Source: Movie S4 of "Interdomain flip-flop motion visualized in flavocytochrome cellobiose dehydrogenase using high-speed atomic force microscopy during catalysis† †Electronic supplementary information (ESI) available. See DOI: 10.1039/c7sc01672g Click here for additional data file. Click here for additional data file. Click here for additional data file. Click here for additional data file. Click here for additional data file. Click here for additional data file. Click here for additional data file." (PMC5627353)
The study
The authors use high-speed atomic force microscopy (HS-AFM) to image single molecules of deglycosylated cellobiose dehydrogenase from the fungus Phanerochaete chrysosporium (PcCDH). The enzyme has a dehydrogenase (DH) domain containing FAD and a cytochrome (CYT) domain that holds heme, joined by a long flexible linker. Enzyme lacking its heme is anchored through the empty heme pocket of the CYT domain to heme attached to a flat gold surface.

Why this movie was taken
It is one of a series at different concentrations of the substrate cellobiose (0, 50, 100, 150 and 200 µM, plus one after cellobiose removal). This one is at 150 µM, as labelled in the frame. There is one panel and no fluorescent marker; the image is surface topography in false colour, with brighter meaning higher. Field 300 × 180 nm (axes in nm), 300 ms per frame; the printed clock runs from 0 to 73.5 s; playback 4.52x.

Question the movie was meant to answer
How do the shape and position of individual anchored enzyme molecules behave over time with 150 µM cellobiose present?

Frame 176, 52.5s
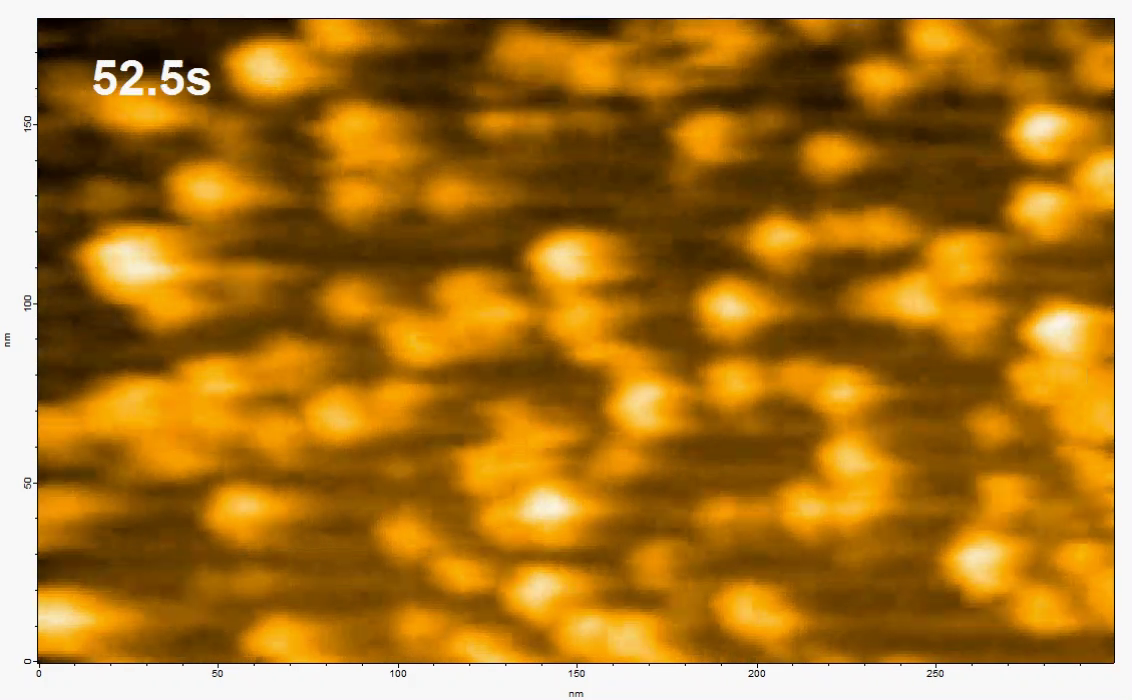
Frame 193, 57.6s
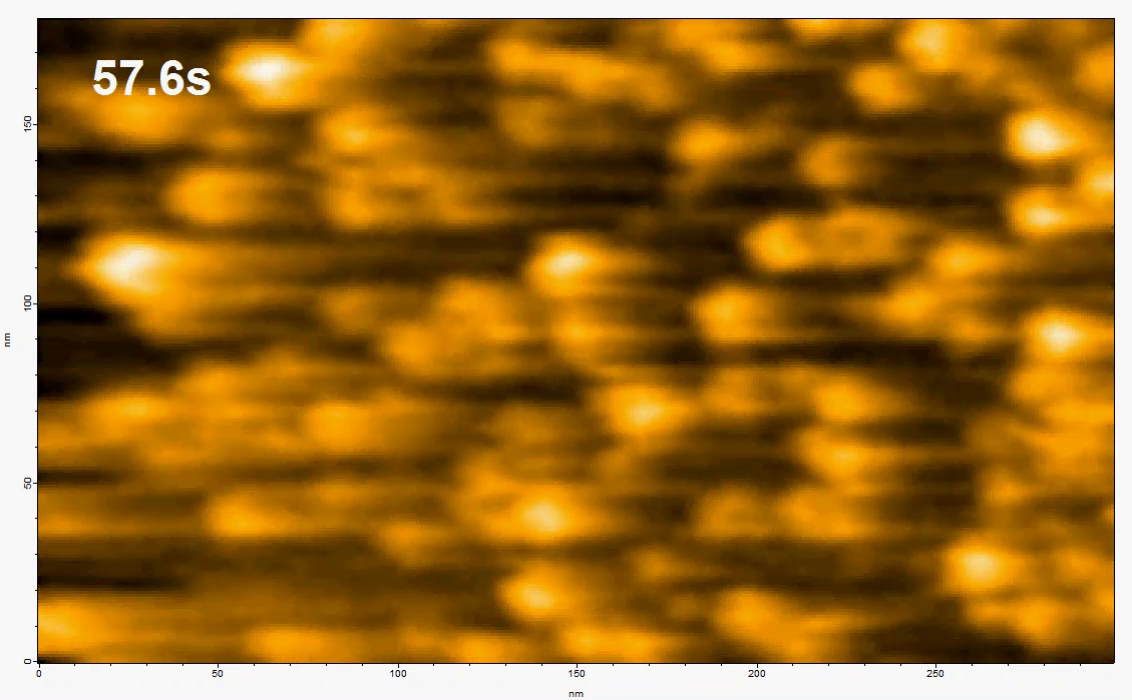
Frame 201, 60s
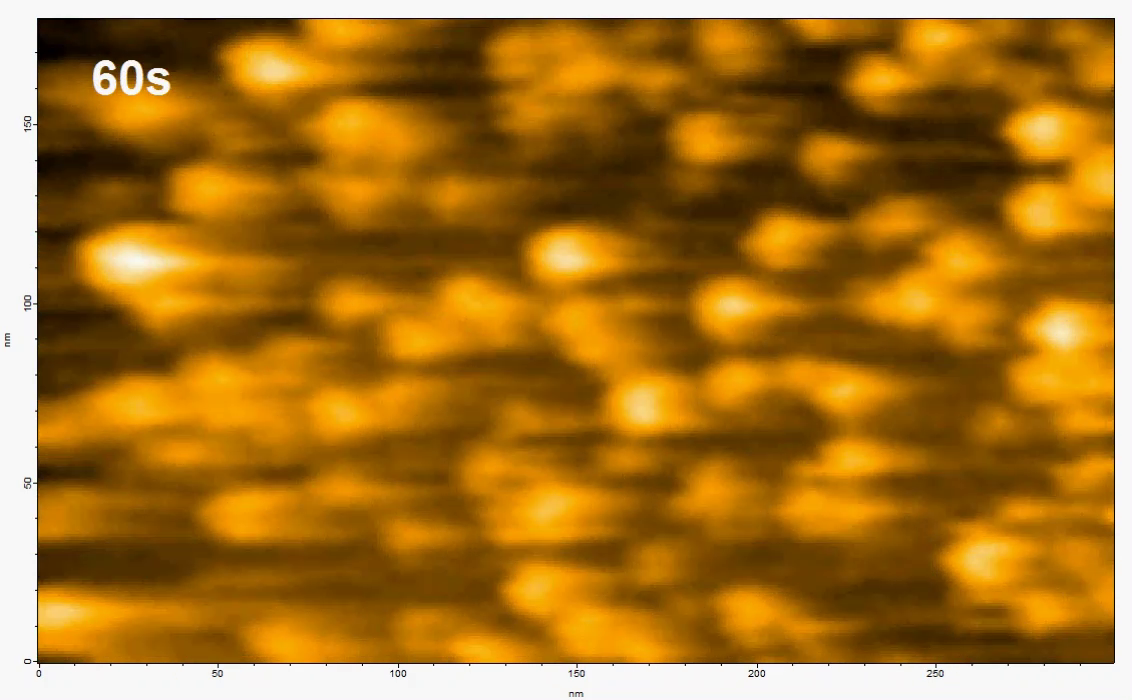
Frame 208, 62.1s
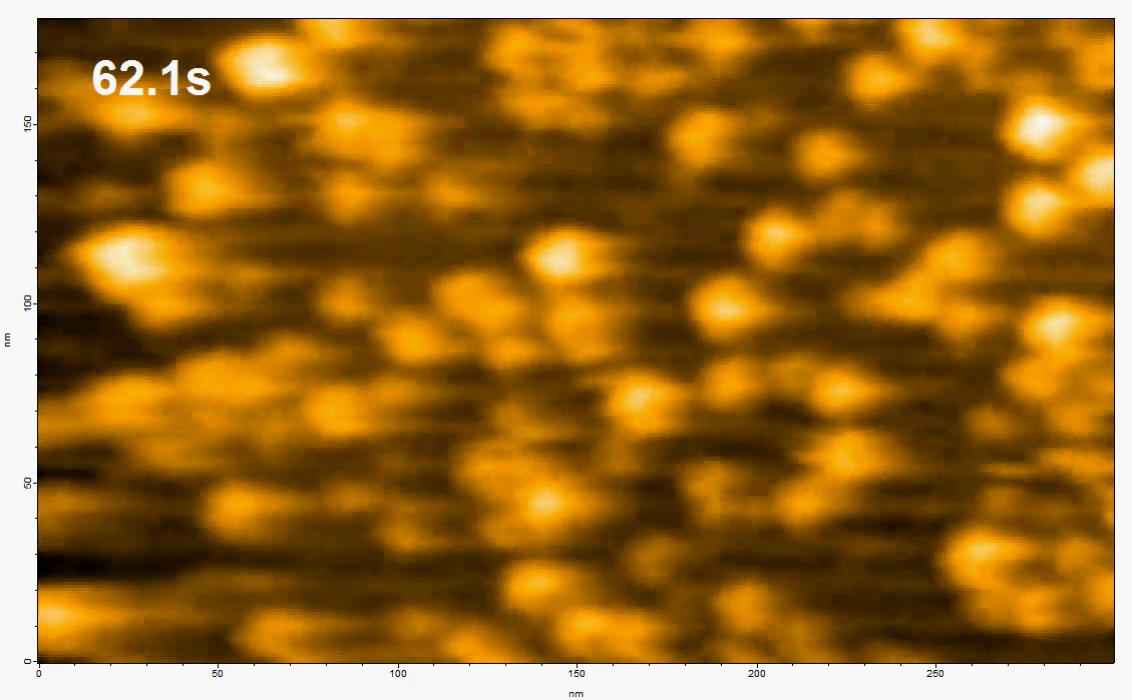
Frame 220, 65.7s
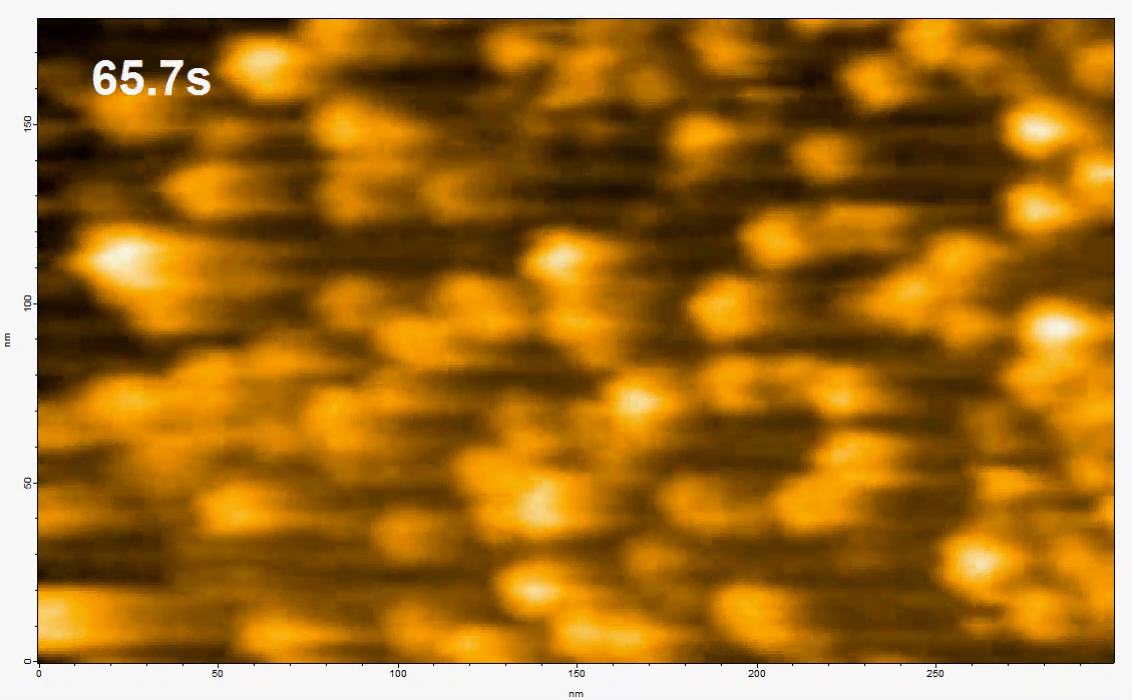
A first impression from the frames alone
A low segment switches between two revisited orientations, and its preferred one changes near 49 s. Seen: for most of 10-49 s the segment stands clear of its compact left neighbour. From 49.2 s it mostly lies sideways against it, with returns to the upright position near 53.7-54.6, 67.8-68.1 and 73.5 s. Switches can occur within one 300 ms frame, and dwells last up to about 4 s, while the neighbour barely moves. Inference: this fits a DH domain pivoting about a fixed CYT domain. The change in occupancy would be a slow second process on top of fast switching, such as a new weak contact, a change of anchor or a change of redox state. A loosely held separate enzyme remains possible. The change starts before the scan tails lengthen, so poor tip tracking does not explain its onset.

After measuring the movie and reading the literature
A swinging enzyme lobe changes its favourite direction
In one surface-anchored enzyme, a lobe that swings among many directions began, 49 seconds into the movie, to spend most of its time on one side, and a test of whether neighbouring molecules hold it there came out negative.

One low molecule in this field has a base that stays put and a second lobe, 9-12 nm away, that moves, often from one 300 ms frame to the next. The compact molecule to its left is a separate neighbour.

The reported change at 49.2 s is there. With no date supplied, a change-point search at the left position picks frame 165 (p = 0.0015). After removing the scan tail measured on another molecule it picks the same frame, with p between 0.0015 and 0.034 depending on block length, although a cruder tail subtraction gave frame 151 and p = 0.05. Left occupancy rises from 14% to 66%. Tails lengthen only afterwards.

The two-orientation picture is too simple. Ten holds of at least five frames are spread over left, upper-right, right and lower-right directions, and an upper-right hold in frames 83-97 is as long as the longest left hold, 4.5 s each. What changes is the favoured side.

My first explanation was that neighbours catch the lobe. It did not survive its test. Half of the holds (5 of 10) point towards a neighbour, and half of the circle would by chance. Dwells are no longer near neighbours (2.15 against 2.12 frames, rotation p = 0.49). The steadiness of frames 165-179 does not carry over to the later left frames. Contact with the left neighbour may still explain this one phase, but that is untested.

The 200 µM movie shows the same field (r = 0.82). There the left preference does not repeat: the lobe holds one oblique direction, then fades. The imaged volume falls, so a loosely bound second enzyme stays a serious rival to a tethered DH domain. Repeated return to one base favours the tether; a separation well beyond the 3.56 nm closed-state distance does not decide it. Tip influence also remains open, since drift reverses near the onset and tips can disturb weak bonds. Nothing reports redox state.

The source paper already describes a lobe swinging about a fixed part and returning within about a second, and shows it in Fig. 2 and the graphical abstract. Its averaged correlation values cannot show a timed change. What is left as new is small: in one molecule, a dated change of preference with multi-second holds and no established cause. Raw heights, retrace images, sparse anchoring and a scan-force series would be needed to say more.

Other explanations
1. Separate, loosely held enzyme hopping around an anchored one, about 30%. For: lobe about as high as the base, large separation, fades at 200 µM, volume not conserved. Against: repeated returns to one base; the paper draws comparable separations. Fading could also be closure or motion too fast to image.

2. New weak contact with the left neighbour causes the 49 s phase, about 20%. For: the lobe fills the gap; frames 165-179 are very steady (0.970). Against: the general neighbour test is negative, a 15-frame hold at 59° points at no listed neighbour, and 187-246 is no steadier than the free upper-right phase.

3. Tip or scan-condition effect sets the preference, about 20%. For: y-drift reverses near frame 160, the left position lies along the fast axis, and tips can break weak bonds. Against: short tails at onset; the long 200 µM hold is oblique. No force series or retrace.

4. Pure scan-tail artefact for the onset, under 5%; tails do contaminate later left frames.

5. Redox phase or change of anchor, about 5% each: redox is not reported by the movie; base and neighbour stay put.

Percentages for 1 (what the lobe is) and 2-5 (why the preference changes) answer different questions; the rest of the second set is unexplained slow fluctuation, about 45%.

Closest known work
Nearest: PMC5627353 (opened, source). Same: fixed lobe, moving lobe, return to similar positions. Left as new: in one molecule, a dated change of preferred direction and holds of up to 4.5 s.

PMC4507011 (opened, passages): closed, partly closed and open CDH conformers by SAXS; other species, no time course.
PMC10278072 (opened, passages): linker sets domain reach; closed centre distance 35.6 Å; no single-molecule imaging in passages read.
PMC7496922 (opened, passages): HS-AFM tips disrupt streptavidin-biotin binding; a caution.
PMC4676925 (keyword search only, no match). PMC10726044, PMC10357501: search openings only.

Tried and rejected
Neighbour capture as a rule: my first reading, from three steady directions; failed the dwell, step and rotation tests. Steadiness as proof of capture: base-only stretches at 200 µM are as steady (0.944-0.961) as the parked one (0.955), and left frames 187-246 are only 0.851. Two-state model: rejected. Tail as cause of the onset: rejected, though plain subtraction moved the change point to frame 151, p = 0.05. Field-wide change-point map: unusable, edges, drift and tails. Two-level site count: usable for 0, 100 and 150 µM only. Volume and base height to separate folding from departure: inconclusive. Late 200 µM 'holds' in a check (after about frame 130) are weak signals after the lobe faded, not trusted. Frames 181-186 and 211 of that movie are corrupted or over-bright. A check failed with a code error.

